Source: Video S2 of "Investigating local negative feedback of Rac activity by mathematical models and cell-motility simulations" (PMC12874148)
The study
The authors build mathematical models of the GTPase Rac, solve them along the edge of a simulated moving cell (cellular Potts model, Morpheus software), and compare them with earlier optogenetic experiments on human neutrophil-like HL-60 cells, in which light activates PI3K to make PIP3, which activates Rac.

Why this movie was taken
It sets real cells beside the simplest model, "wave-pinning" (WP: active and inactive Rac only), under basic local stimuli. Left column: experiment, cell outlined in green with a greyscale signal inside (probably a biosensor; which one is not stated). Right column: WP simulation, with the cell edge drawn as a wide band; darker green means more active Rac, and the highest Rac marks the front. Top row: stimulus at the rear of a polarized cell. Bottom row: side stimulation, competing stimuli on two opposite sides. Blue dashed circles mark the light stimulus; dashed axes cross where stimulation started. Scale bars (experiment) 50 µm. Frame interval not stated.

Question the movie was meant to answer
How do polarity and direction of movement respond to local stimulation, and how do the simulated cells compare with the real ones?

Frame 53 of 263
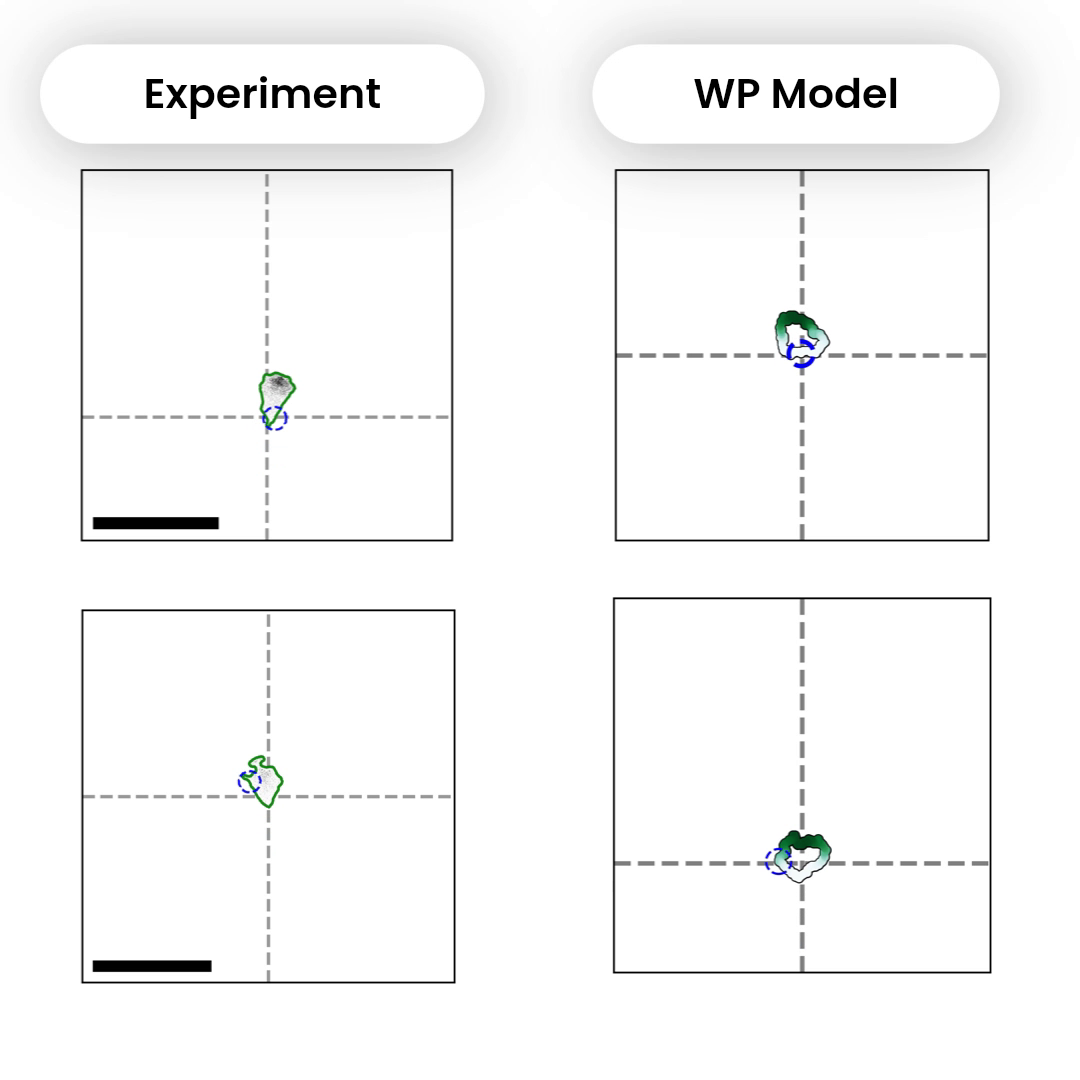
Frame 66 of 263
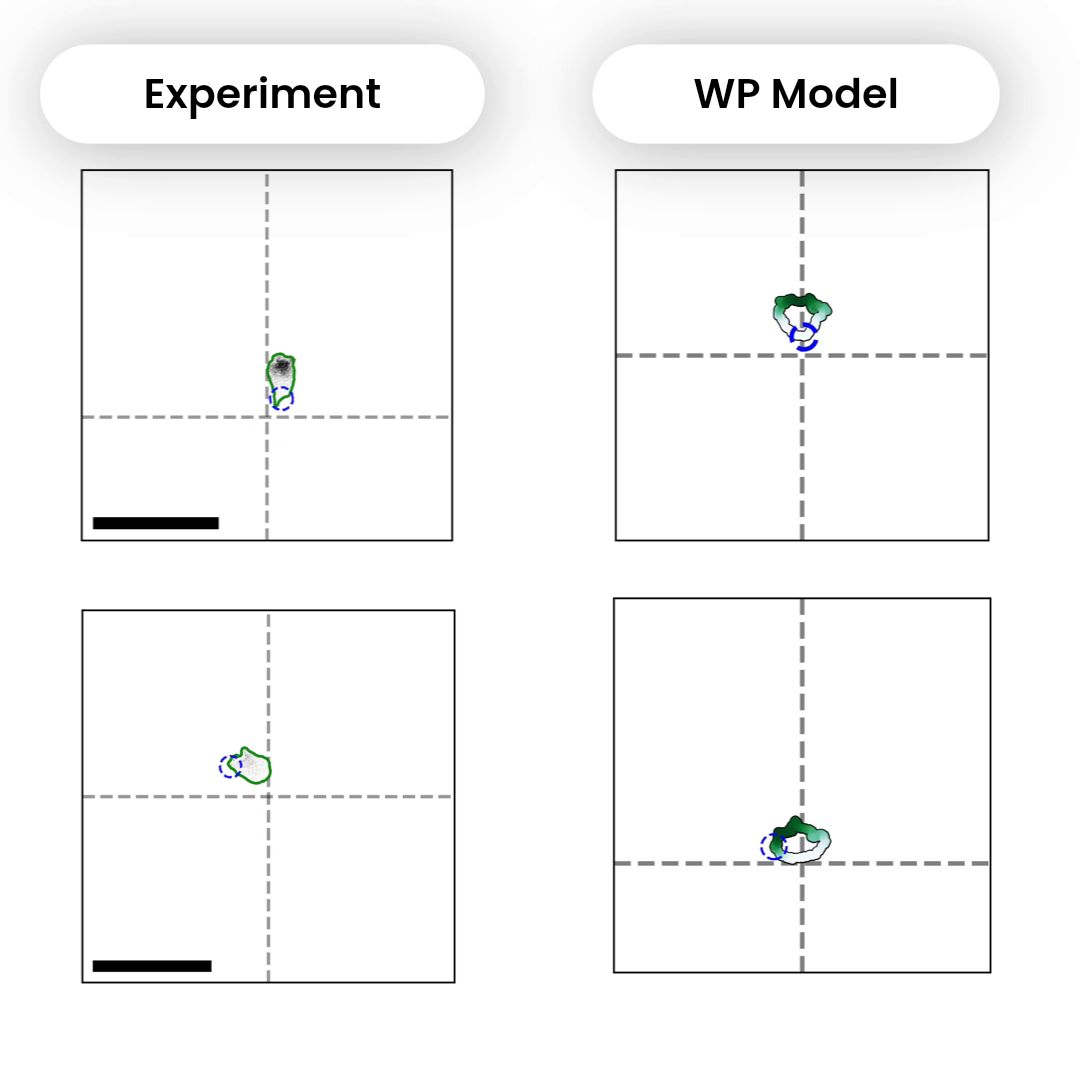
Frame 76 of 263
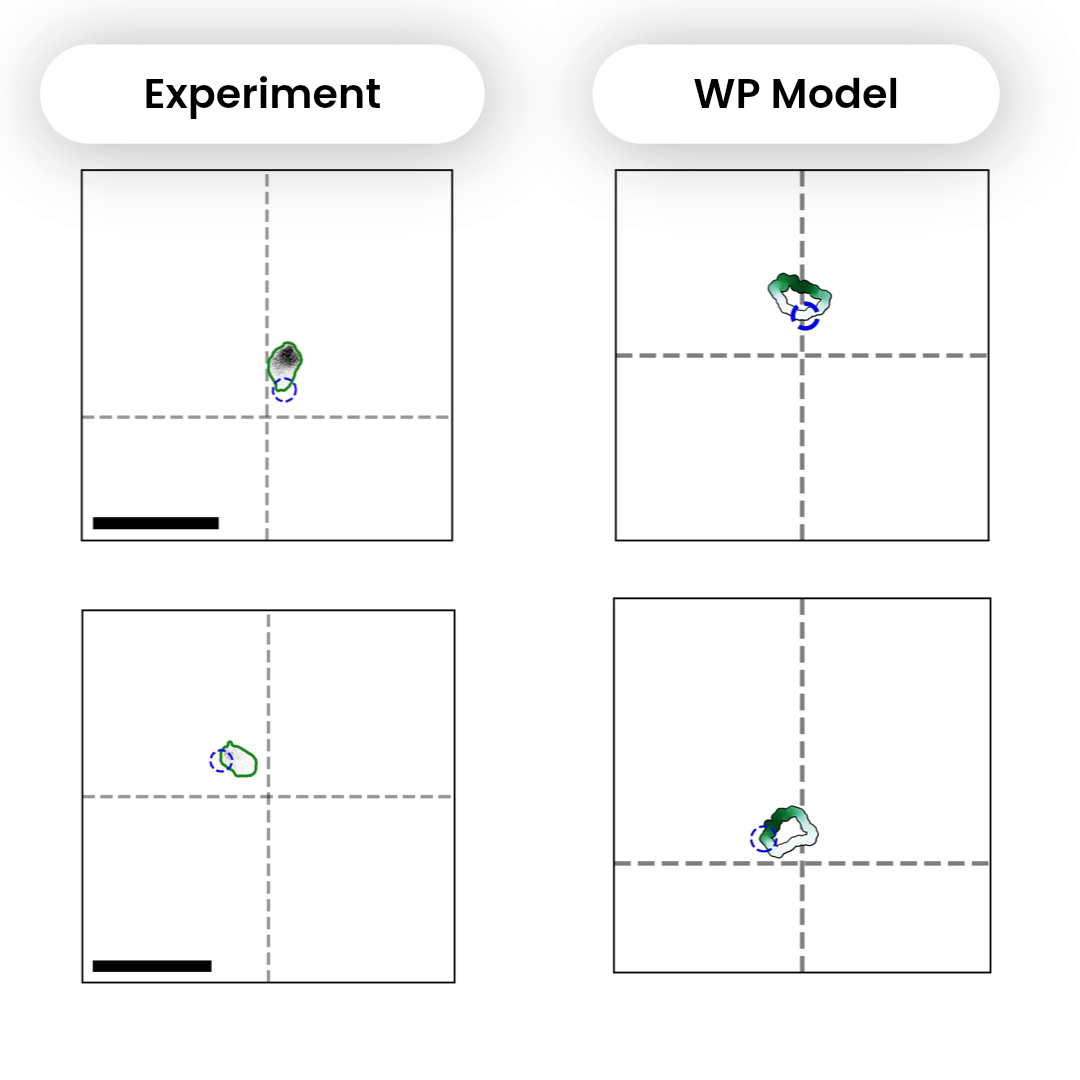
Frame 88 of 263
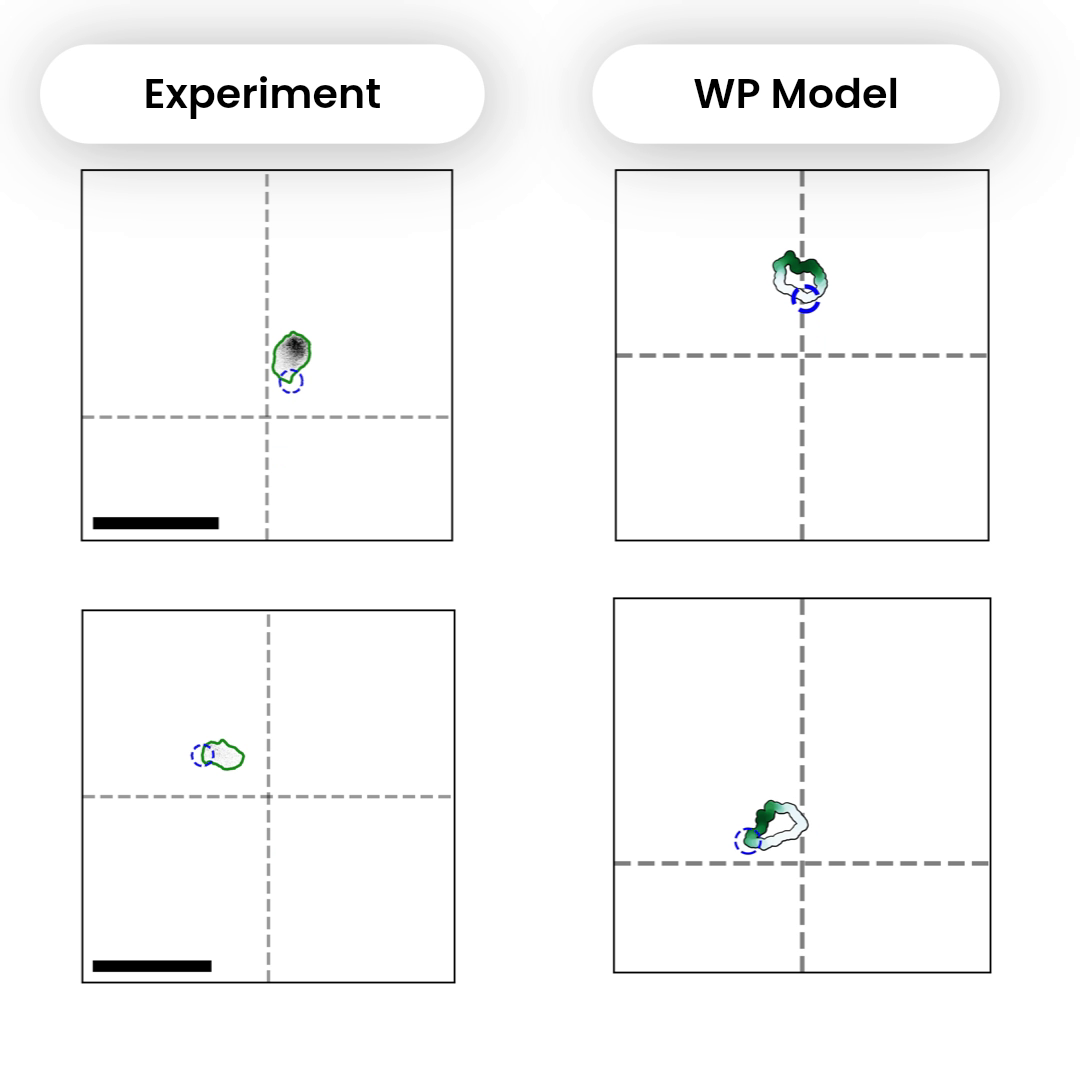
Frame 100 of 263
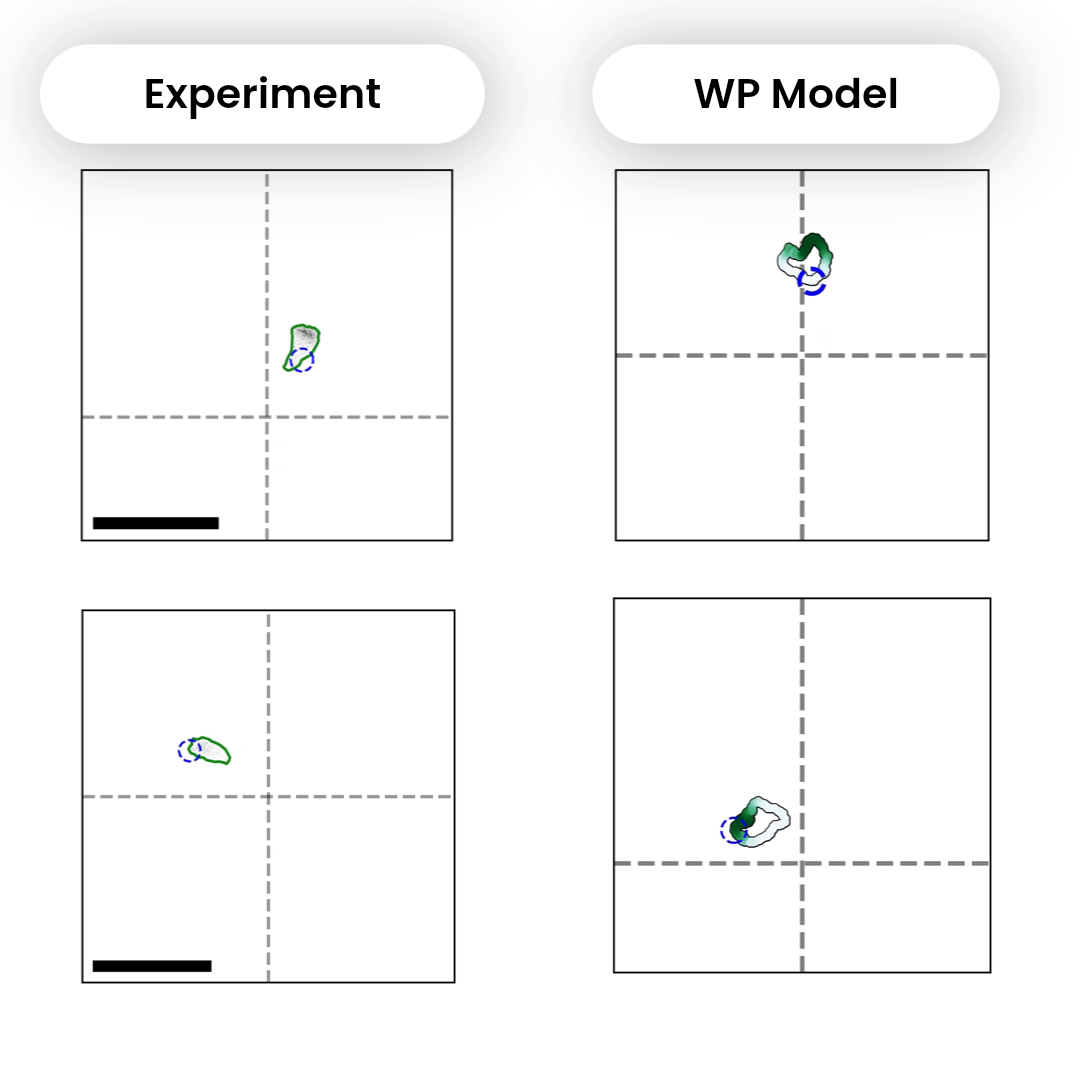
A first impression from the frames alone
The frontal signal is weak while the tail is stretched and returns as it retracts, hinting at a mechanical brake on the front. Seen: the signal is faint when the rear is drawn to a point (53-60) and recovers as it comes in (66-76). It is faint as the tail stretches with its tip nearly fixed (97-112) and recovers through release (120-124). It weakens around the sideways tail (199-202) and darkens as that retracts (209-217). It is faint with a horned rear (247) and regathers after a single tail forms (262). A counterexample is 150-155, with a thin tail spike and a dense front. Established: membrane tension can restrain protrusion and Rac activity in neutrophil-like cells. Inference: a tethered tail may raise tension and damp the front until release. Because the sensor is reported to be imaged by TIRF, rounding, thickening or better contact after retraction could produce the same pattern without any Rac change.

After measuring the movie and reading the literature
Front signal fades, then returns before tail release
In one light-steered neutrophil-like cell the front (Rac) signal faded four times; in the three fades with a long tail it was half recovered before the tail had shortened by half, but in only one was the tail still fully stretched, so a tail-operated brake is not supported, though one cell cannot rule it out.

The first reader saw the upper real cell lose its dark frontal signal when its tail was drawn out and regain it as the tail came in, and proposed a mechanical brake on the front. Two tests that this needs cannot be run here: there is no tension or contact marker, and no second rear-stimulated cell. Everything below is one cell, 57 distinct images and four fades.

The fades are real. All four appear in two measures of the front, three recover nearly fully, and bleaching, saturation or display scaling do not explain them.

The coupling to tail release is weaker than described. In three of three long-tailed fades the signal was half recovered before the tail had shortened by half. Only one of the three passes a strict test: from frame 103 to 116 the tail tip stayed put, the tail grew to about 14 micrometres, and the signal regained 58% of its loss. In the first event the tip was already moving, and in the third the tail had begun to shorten before the signal turned, which a brake would allow. The fourth fade, the deepest, had a short tail. Over the whole record the tail correlation is not significant (rho -0.31, p 0.21). It is -0.16 without the second event but -0.62 without the fourth, so it rests on which event is counted.

The signal goes more steadily with the outlined footprint (rho 0.62, 0.53-0.69 with any event left out). But footprint is not its simple cause: in three of four events the outline was still shrinking when the signal had begun to recover. New protrusion rises together with the signal or slightly ahead of it, so I do not claim that Rac returns first.

My preferred reading, at about even odds, is repeated partial collapse and re-formation of the front, with the tail stretched as the front advances. It fits the original study, in which back-lit cells U-turn or depolarise with the footprint leaving the TIRF plane. The front dims more than the rear, so some true Rac loss is likely but not shown. The tension premise has evidence against it: in HL-60 cells, slower tail retraction on more fibronectin left tether force unchanged.

The source paper shows snapshots of this cell in Figure 6 and no time course; the other figures opened, 1, 4, 15 and S3, do not show it. What is new is only the order of events in this one cell. The raw two-channel recordings, said to be on Zenodo, would decide it: across all back-stimulated cells, does contact-normalised signal recover before the tail lets go?

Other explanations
(1) Tail tension brakes the front and release frees it: about 12%. For: tail lengthens towards the fade in E2 and E3 and was long through E1; rho -0.62 without E4; E3 timing is compatible. Against: half recovery at maximal tail in E2; half recovery before the tail halves in 3 of 3; E4 fades with a short tail; partial -0.13 given area. Published: in HL-60 cells more fibronectin slowed tail retraction but left tether force unchanged across 10-fold density. Missing tests: tension probe, tail cutting.

(2) Only optical change in TIRF contact or thickness: about 15%. For: no normalisation; footprint coupling. Against: front falls more than rear; area still falling while signal recovers in 3 of 4 events. Missing test: membrane or contact marker.

(3) Spontaneous Rac/protrusion cycling or local negative feedback unrelated to the tail: about 18%. For: no fade of this depth in the 8 pre-stimulus images is too short a baseline to exclude it; protrusion and signal rise together. Against: irregular spacing (minima f56, f103, f199, f246); one cell. The last fade coincides with reversal of polarity and may be of a different kind.

(4) Bleaching or display scaling: about 2%. Signal is back at 234 at f186. It could add to E4.

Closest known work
Nearest, PMC10553818 (Town & Weiner 2023, opened in passages). Same: rear PI3K stimulation, Pak-PBD-mCherry in TIRF, U-turn or depolarisation with loss of footprint. Left as new: only the image-by-image order of fade, recovery and tail release in one cell; its figures could not be viewed here.
PMC4900667 (opened in passages): tension limits actin assembly in neutrophils, the idea behind the brake; slowing tail retraction by adhesion did not change tether force. Differs: population tether force, no single-tail events.
PMC13279283 (opened in passages): Rac protrusion raises tension and activates Rho at the other end; aspiration and osmotic shock did not activate Rac; rear contraction can activate Rac distally through blebbing. Differs: no tail-tethering test in the passages read.
PMC3308728 (Houk et al. 2012): tried, not in the open collection.
Abstract openings only: PMC8942371, PMC10724141, PMC7380942 (Rac in protrusion-retraction cycles, other cells), PMC12629209 (voltage and tail retraction in neutrophils).

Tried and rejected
Bleaching: rejected up to f186. Display rescaling and saturation: rejected. Repeated frames: removed (other movies). Measure of front: 95th percentile gives the same 4 fades, with half recovery one image earlier in E1, E2 and E4. Tail length as general predictor: not significant, depends on which event is left out (-0.16 without E2, -0.62 without E4). Footprint as sole cause: weakened, area lags the signal minimum in 3 of 4 events. Inscribed radius: p 0.041, but 0.096 with the 95th percentile. My earlier idea that front signal precedes protrusion: not supported, protrusion is level or slightly ahead. Uniform dimming: not sufficient. Replication: not testable under the same condition.

